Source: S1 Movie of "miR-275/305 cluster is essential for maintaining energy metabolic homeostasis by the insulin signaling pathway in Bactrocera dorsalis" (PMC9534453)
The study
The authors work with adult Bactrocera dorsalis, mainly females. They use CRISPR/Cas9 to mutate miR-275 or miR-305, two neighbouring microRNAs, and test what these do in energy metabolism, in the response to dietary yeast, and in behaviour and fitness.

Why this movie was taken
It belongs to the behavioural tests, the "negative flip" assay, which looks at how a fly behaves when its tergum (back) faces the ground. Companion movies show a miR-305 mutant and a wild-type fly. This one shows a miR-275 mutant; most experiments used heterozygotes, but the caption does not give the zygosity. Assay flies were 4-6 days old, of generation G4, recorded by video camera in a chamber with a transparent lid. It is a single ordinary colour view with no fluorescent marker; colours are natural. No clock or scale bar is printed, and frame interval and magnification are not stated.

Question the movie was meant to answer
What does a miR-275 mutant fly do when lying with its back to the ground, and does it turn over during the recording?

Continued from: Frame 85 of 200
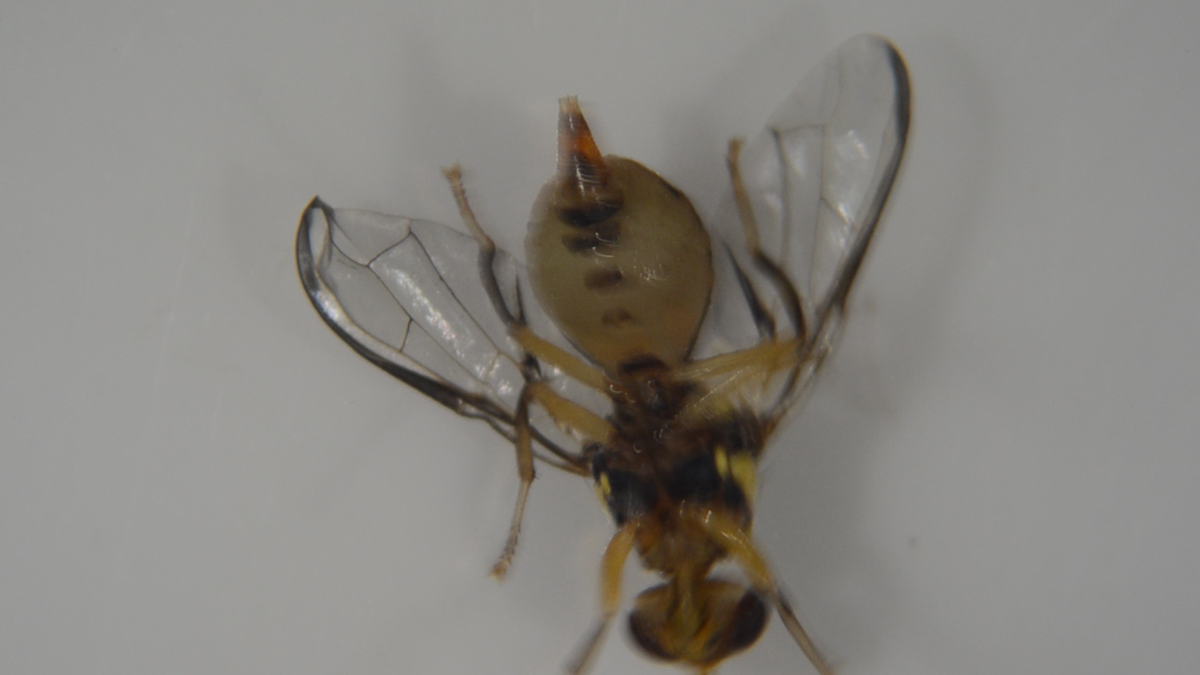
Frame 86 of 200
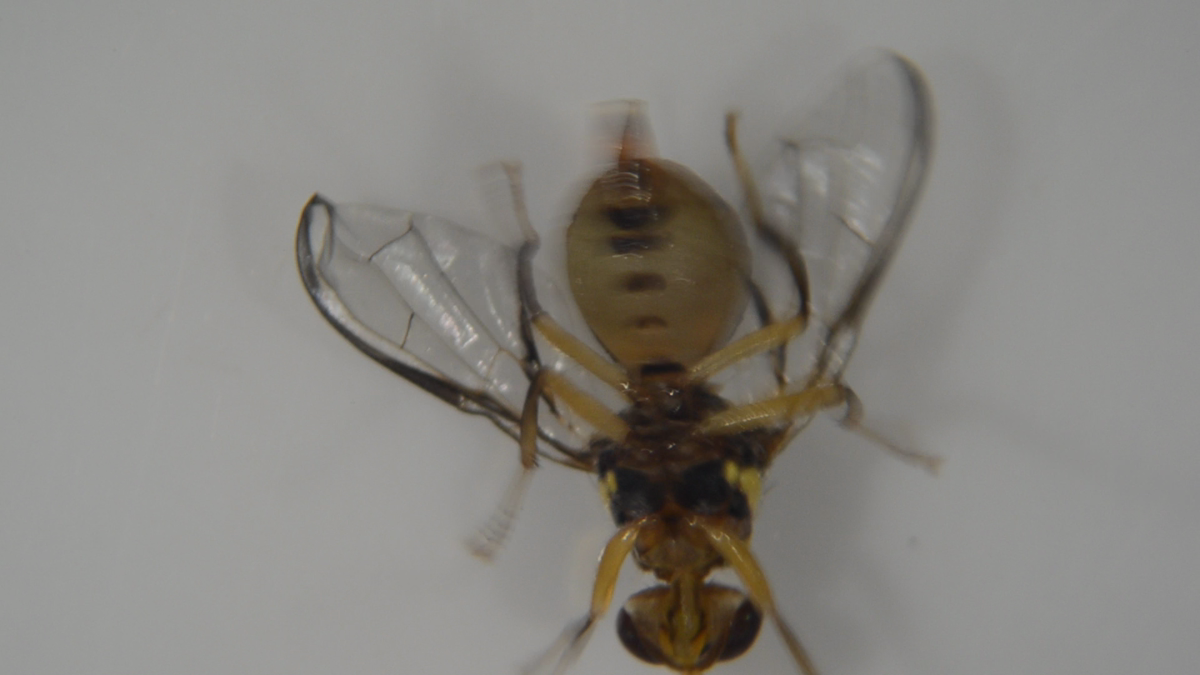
The mutant's burst now becomes the same rightward swing as her previous one: she turns on her back without rolling. Her abdomen swings toward her right, with its tip most smeared, while her head shifts slightly left and her thorax stays near the pivot. Her sternites and leg bases still face up.

The right middle femur, a blur a moment ago, has swept headward off the hind femur and now points out sideways, its foot flung beyond the wing base. The left middle foot also smears as it moves outward. The right hind foot shifts only slightly tailward while its femur changes angle with the body, and the left wing tip again stays put as the right wing swings.

Repeating these moves strengthens the case for a patterned motor program, probably thoracic. The left wing may brace her against the floor, so that the leg sweep and abdominal swing become yaw; weak or mistimed pushing remains possible.

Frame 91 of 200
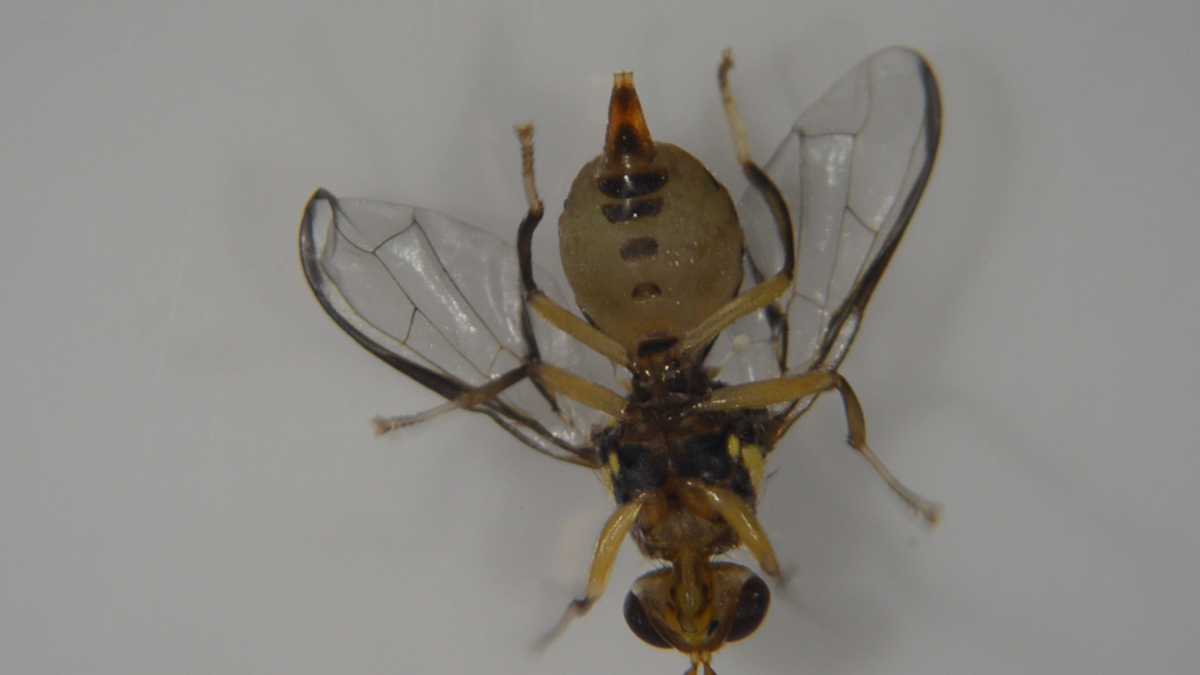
The mutant's third burst runs down the way the earlier two did: the rightward swing stops, her trunk slides a little tailward, and she stays on her back. Her abdomen rocks slightly back to her left, and her sternites sharpen facing up. The slide fades over several frames, more like recoil and settling than a new push.

Her legs stay busy after the trunk slows. The left middle foot sweeps steadily outward and tailward past the leading edge of the wing, then stops. The right middle leg straightens outward and headward, while the forelegs alternately fold and stretch beside her head within single frame steps. Neither hind leg changes pose much.

Her wing tips move less than her thorax, so the wings probably drag on the floor while their hinges flex, braking the slide and propping her against rolling. The repeated ending suggests her motor program runs its course but lacks the leverage, or possibly the timing, to turn her over.

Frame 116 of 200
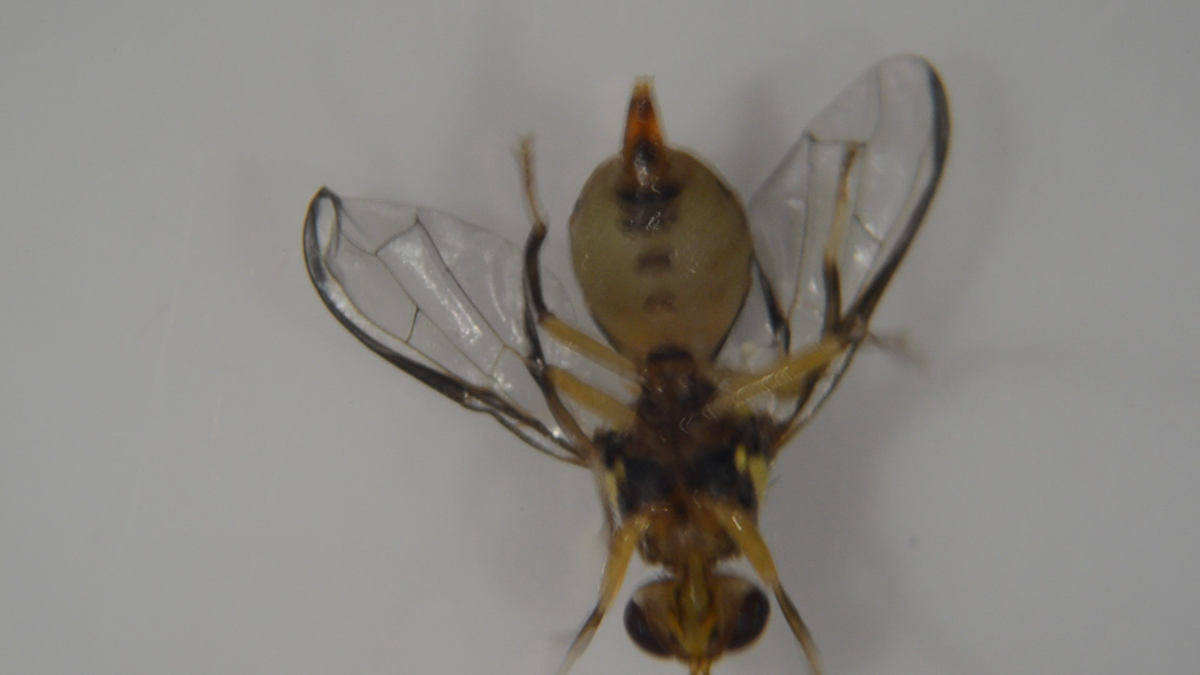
The mutant passes through another searching spell, then starts what looks like a fourth burst, still on her back. At first her trunk holds nearly still while individual legs search. The left middle foot sweeps headward and later tucks in beside the thorax, and the left hind femur swings toward the middle femur and back. The right hind foot sweeps beside the abdomen tip without settling, so it is probably finding no hold.

The build-up again falls on her right: the middle leg straightens outward, then the hind femur swings headward to meet it and its foot crosses over the wing. Both forelegs now reach past her head as her abdomen lurches headward and slightly right. This matches the posture before the last burst, supporting a repeated motor program, probably thoracic, restarted after each pause.

Her trunk blurs while both wings stay sharp, so she is not flapping; zigzag glints suggest shaking, although slight lifting could also blur it. Her renewed effort argues against complete exhaustion, but no roll is visible.

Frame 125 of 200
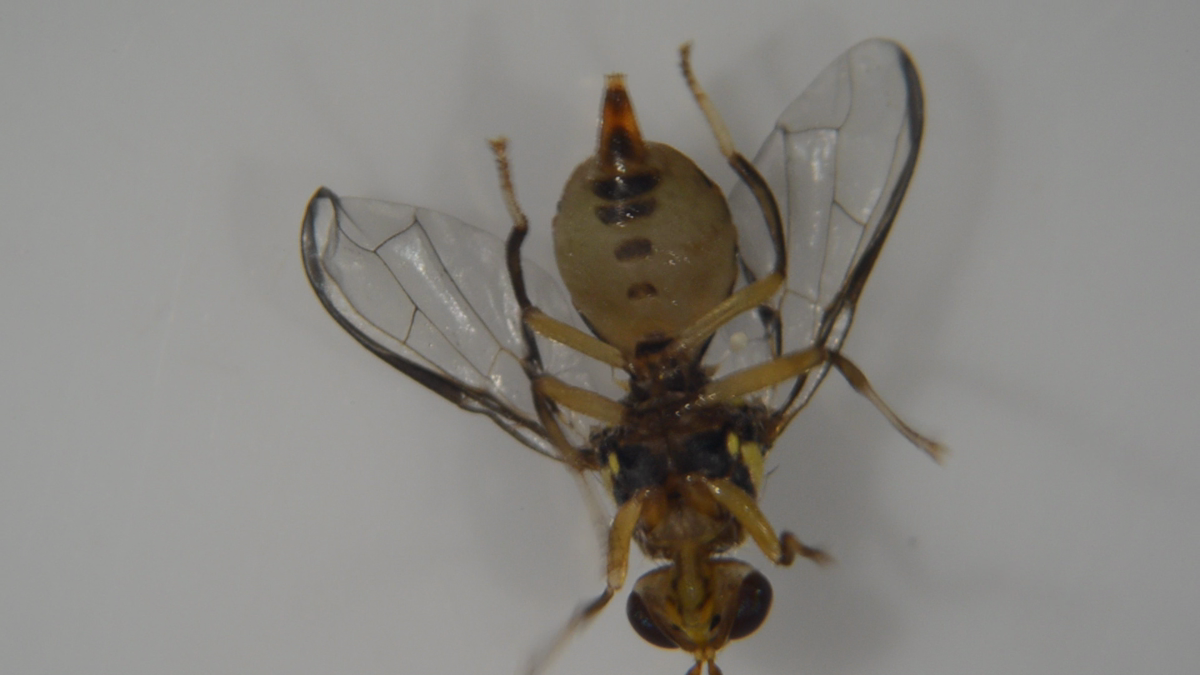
The mutant's fourth burst proves weak. Her trunk keeps pushing headward and trembling for a few frame steps and turns only about 2 degrees toward her right. Her abdomen then jolts back to her left, its tip smearing, and she slides tailward to where she began, her sternites still facing up. The push and spring-back thus recur, but the fast middle-leg sweep that came with the earlier swings is missing, so the motor program is probably variable or was cut short.

As the trunk slides back, the right hind leg releases. Its femur sweeps tailward off the middle femur, reversing the earlier separation, and its foot swings off the wing to rest beyond the abdomen tip. The right wing blurs and shifts inward as the leg leaves. That fits the idea that the leg had been holding the wing open, with elastic recoil at the hinge returning it, but the sliding trunk could also carry the wing.

The left middle foot reaches headward and then curls back, the right middle tibia extends sideways, and the right foreleg folds beside the eye. Joint control persists, but this reset produces neither a clear foothold nor a roll.

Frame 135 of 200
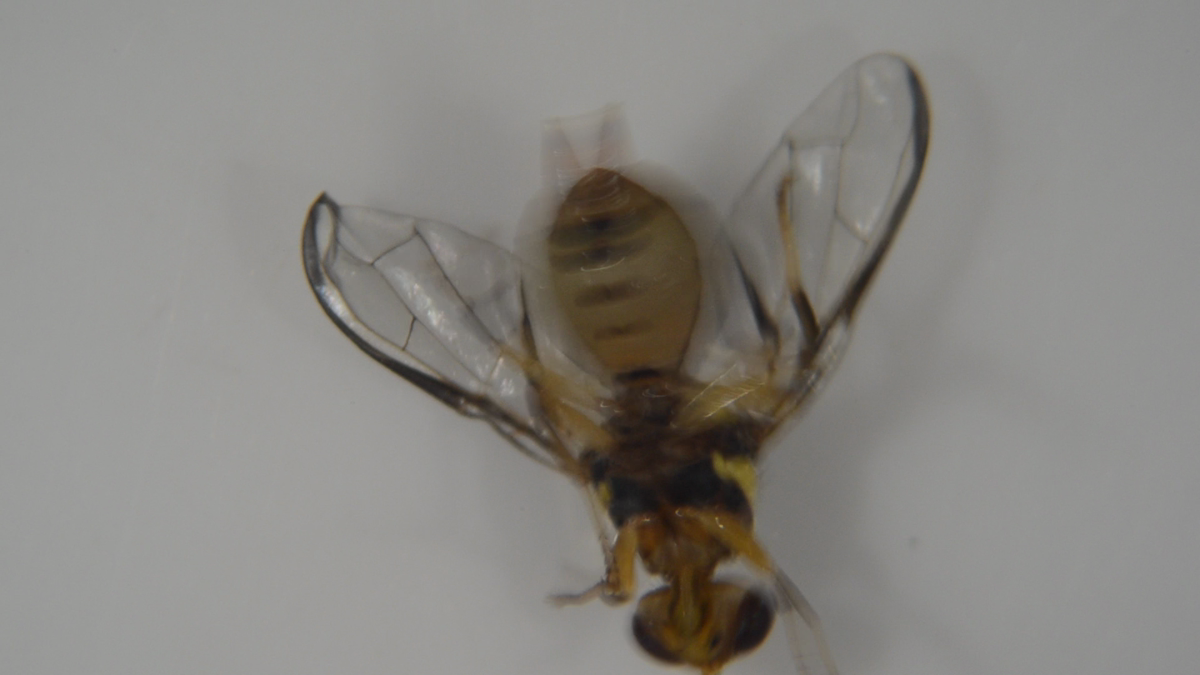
The mutant reloads almost at once and breaks into her strongest shaking so far, still on her back. The last note's hind-leg release was only brief: the right hind femur swings headward to meet the middle femur again and its foot returns over the wing. The right middle foot then draws in toward the wing base, while the forelegs alternate folding and reaching past the head. Her trunk trembles and creeps headward as this posture builds.

By the end her abdomen has jerked headward and to her left, a larger form of the leftward wind-up that preceded her earlier swings. Its tip shows as two ghosts and its glints as repeated arcs, meaning it shakes side to side within one exposure. Both wings and the right hind foot over the wing stay much sharper, which argues against a chamber nudge. Flight muscles firing against pinned wings could shake the trunk, but her right haltere, which in flight beats with the wings (PMC8629423), stays a compact knob through the build-up and blurs only as the whole trunk does. Rapid leg or abdominal contractions working against a braced wing are therefore likelier. Power output is clearly substantial, but her underside still faces up.

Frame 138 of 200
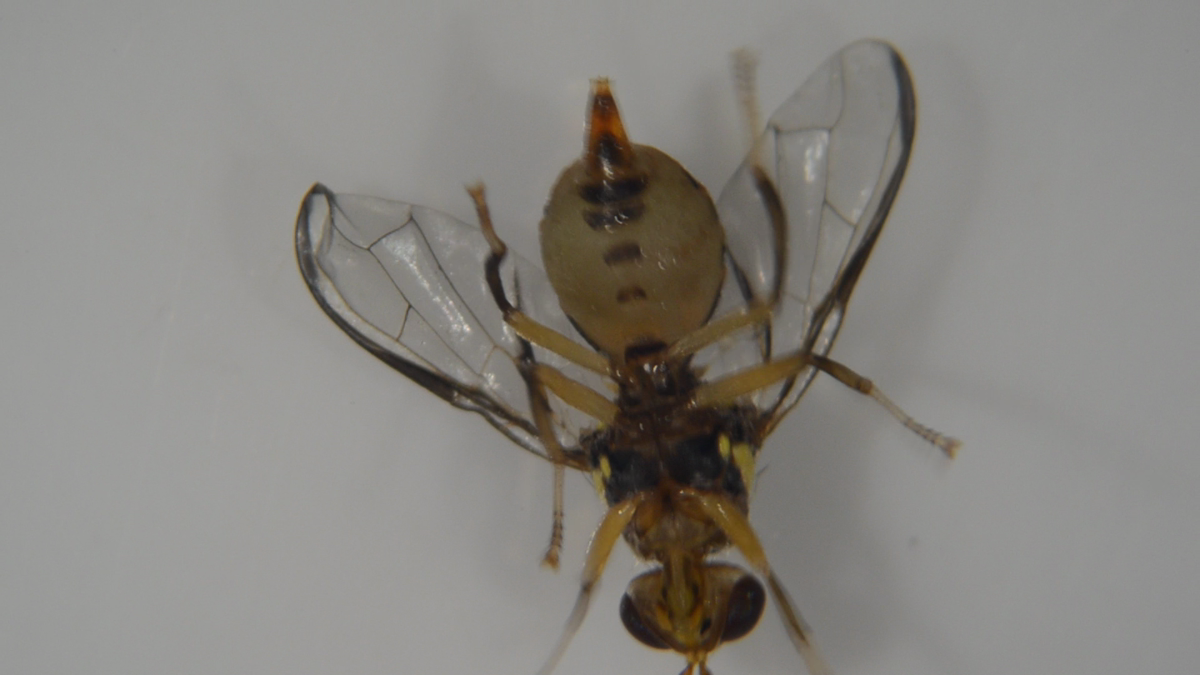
The mutant's violent shaking stops abruptly, leaving her still on her back. The vibration carries through one more frame step, with her abdomen jolting further left and her oviscape still doubled. Then trunk, sternites and oviscape all turn sharp together. She slides tailward about as far as after her earlier bursts, back to where the push began, and her abdomen swings back toward the midline. Shaking that ends this suddenly fits muscle drive being switched off, with floor contact damping what remains. Wings that stay clear give no sign of beating, so leg or abdominal contractions remain the likelier source.

Her legs open out as the shaking ends. The left hind leg unfolds over the wing, the left middle foot points headward and the forelegs reach past her head. On her right, the hind femur separates from the middle femur, while the middle foot whips outward and then comes to rest. The legs let go just as the trunk springs back, so they were probably holding the push. She then returns from bracing to searching, though no grip is visible, and no roll was kept. This time the push also leaves almost no turn.

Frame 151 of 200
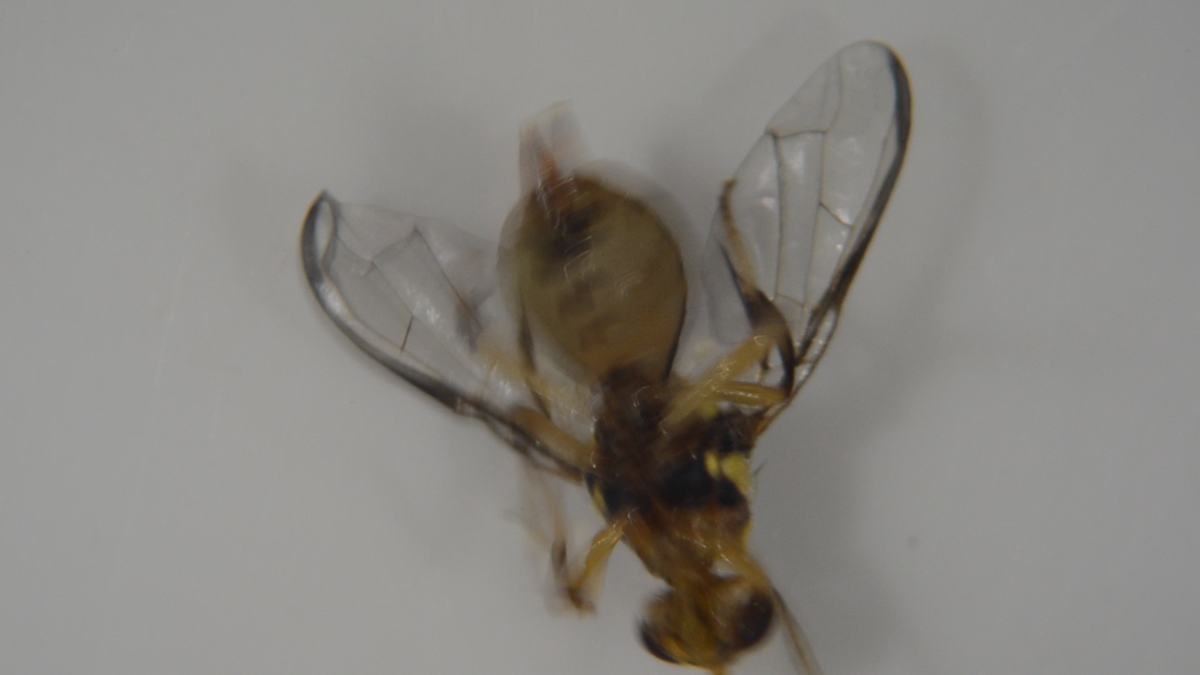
The mutant searches again, then restarts the violent shaking burst, and she is still on her back. Her trunk first only drifts slowly, abdomen toward her left by about 4 degrees, while her right legs rearrange. The right hind femur makes one brief headward swing and returns, then swings headward again and stays, with its foot settling over the wing; the trunk starts trembling as it does so. The right middle leg then draws in and its femur folds tailward across the hind femur, while the left foreleg folds beside the head.

Only after this crossing does her abdomen jerk headward and to her left, with head shifting right and oviscape and sternites smeared into repeated images. This closely matches the previous burst, so leg crossing is probably a bracing step in a repeatable, though variable, motor program. The right wing and hind foot stay sharp while the left legs and abdomen blur, consistent with bracing on her right. Her right haltere is still a recognisable knob, again giving no sign that the flight motor is running. The right side of her thorax shows no more than just before the burst, so she has gained no clear roll, and her underside still faces up.

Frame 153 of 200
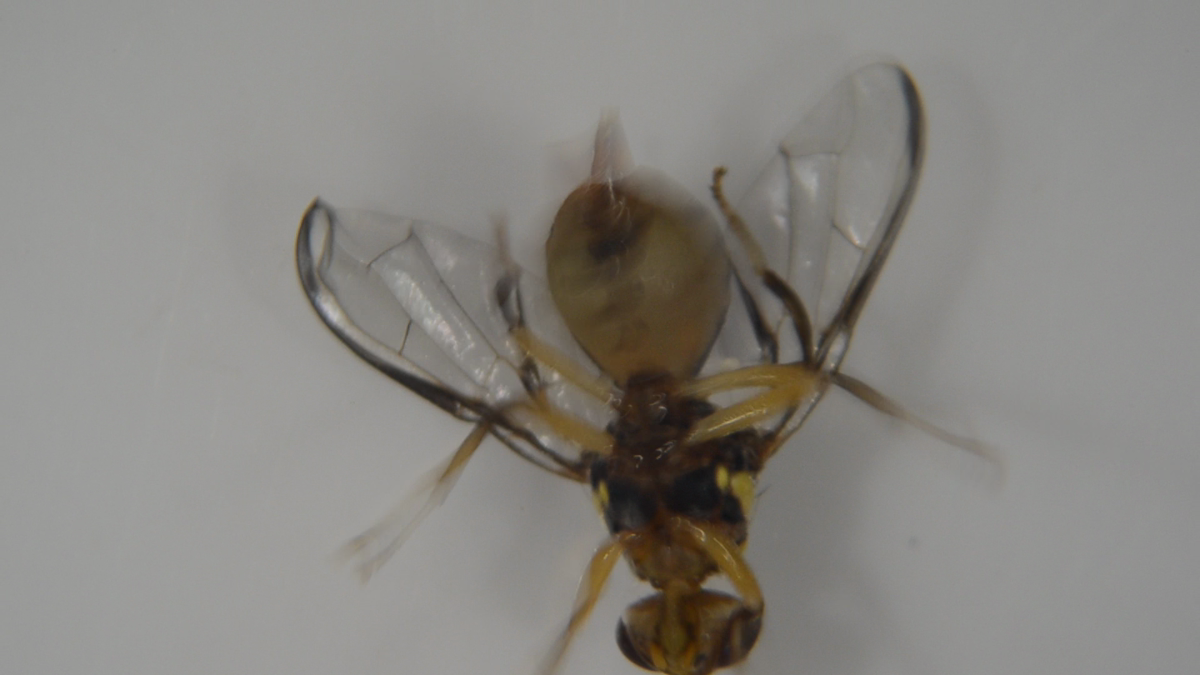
The mutant turns this shaking burst into a swing toward her right, and she is still on her back. The shaking first seems to lull: her sternites and oviscape sharpen for one frame step with her abdomen at its furthest left. Her abdomen then swings toward her right, smearing again, as her head shifts left. Glints on her thorax still trace small zigzags, so some vibration probably persists, and the lull may be only the turning point between the leftward wind-up and the swing.

Her right middle leg moves first, flinging its foot sideways while the abdomen is still left; its femur then comes off the hind femur. The left middle foot swings outward and the left hind leg unfolds tailward. This order suggests that releasing the crossed legs helps launch the swing, with stored elastic strain possibly adding to muscle force. The right hind foot stays over its wing.

Her trunk is now pushed further headward than in any earlier burst, so her drive has not weakened. Both sides of her thorax show, and the effort turns her without rolling her over.

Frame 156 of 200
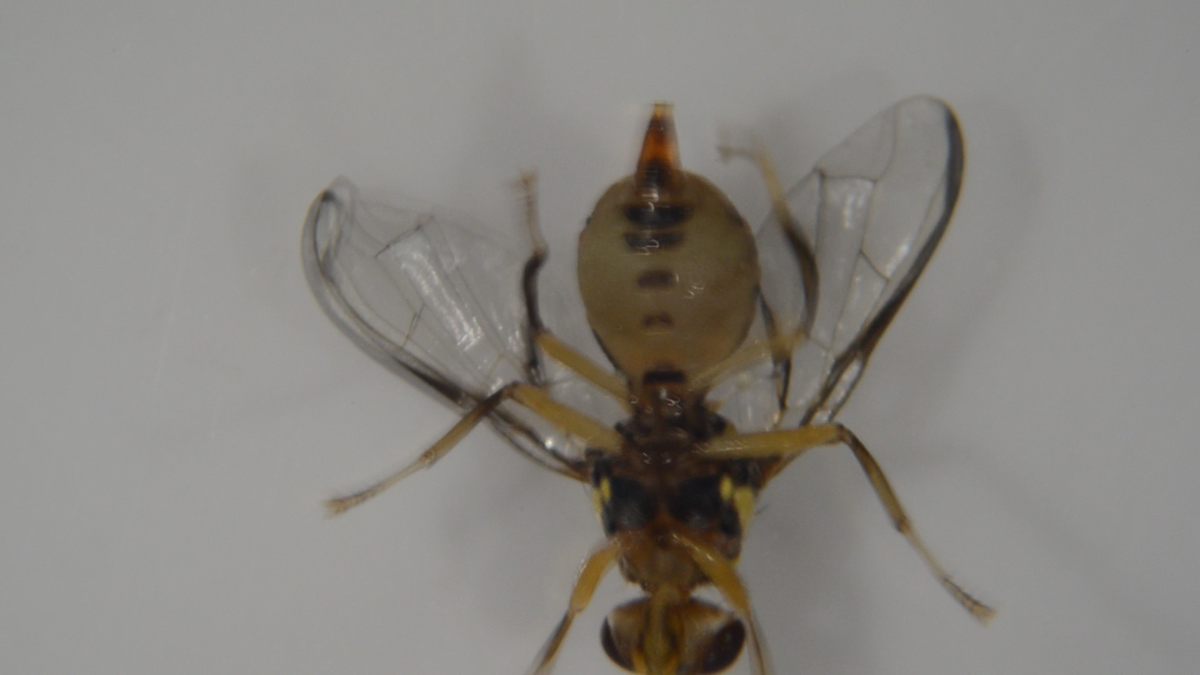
The mutant finishes the shaking burst as an uneven turn toward her right, and she is still on her back. Her abdomen first rocks back toward her left for one frame step while her right wing smears outward, then swings right in two larger steps as her head shifts left. The right wing thus moves before the trunk's next swing, probably levered by the hind foot still lying over it or pulled by wing-hinge muscles. Her left wing tip stays put until the last step, consistent with a brief brace or floor drag on that side.

Her right middle leg flings its foot again during the swing, then comes to rest bent outward. The left middle foot and left hind leg also settle. Only then does the right hind femur blur and swing tailward, opening the gap between the two femora.

Glints still trace small zigzags as her sternites and oviscape sharpen, so the shaking is probably dying down rather than stopping at once. Since just before the burst she has turned by about 10 degrees, but both sides of her thorax show equally, so this effort again yields yaw, with no lasting roll.

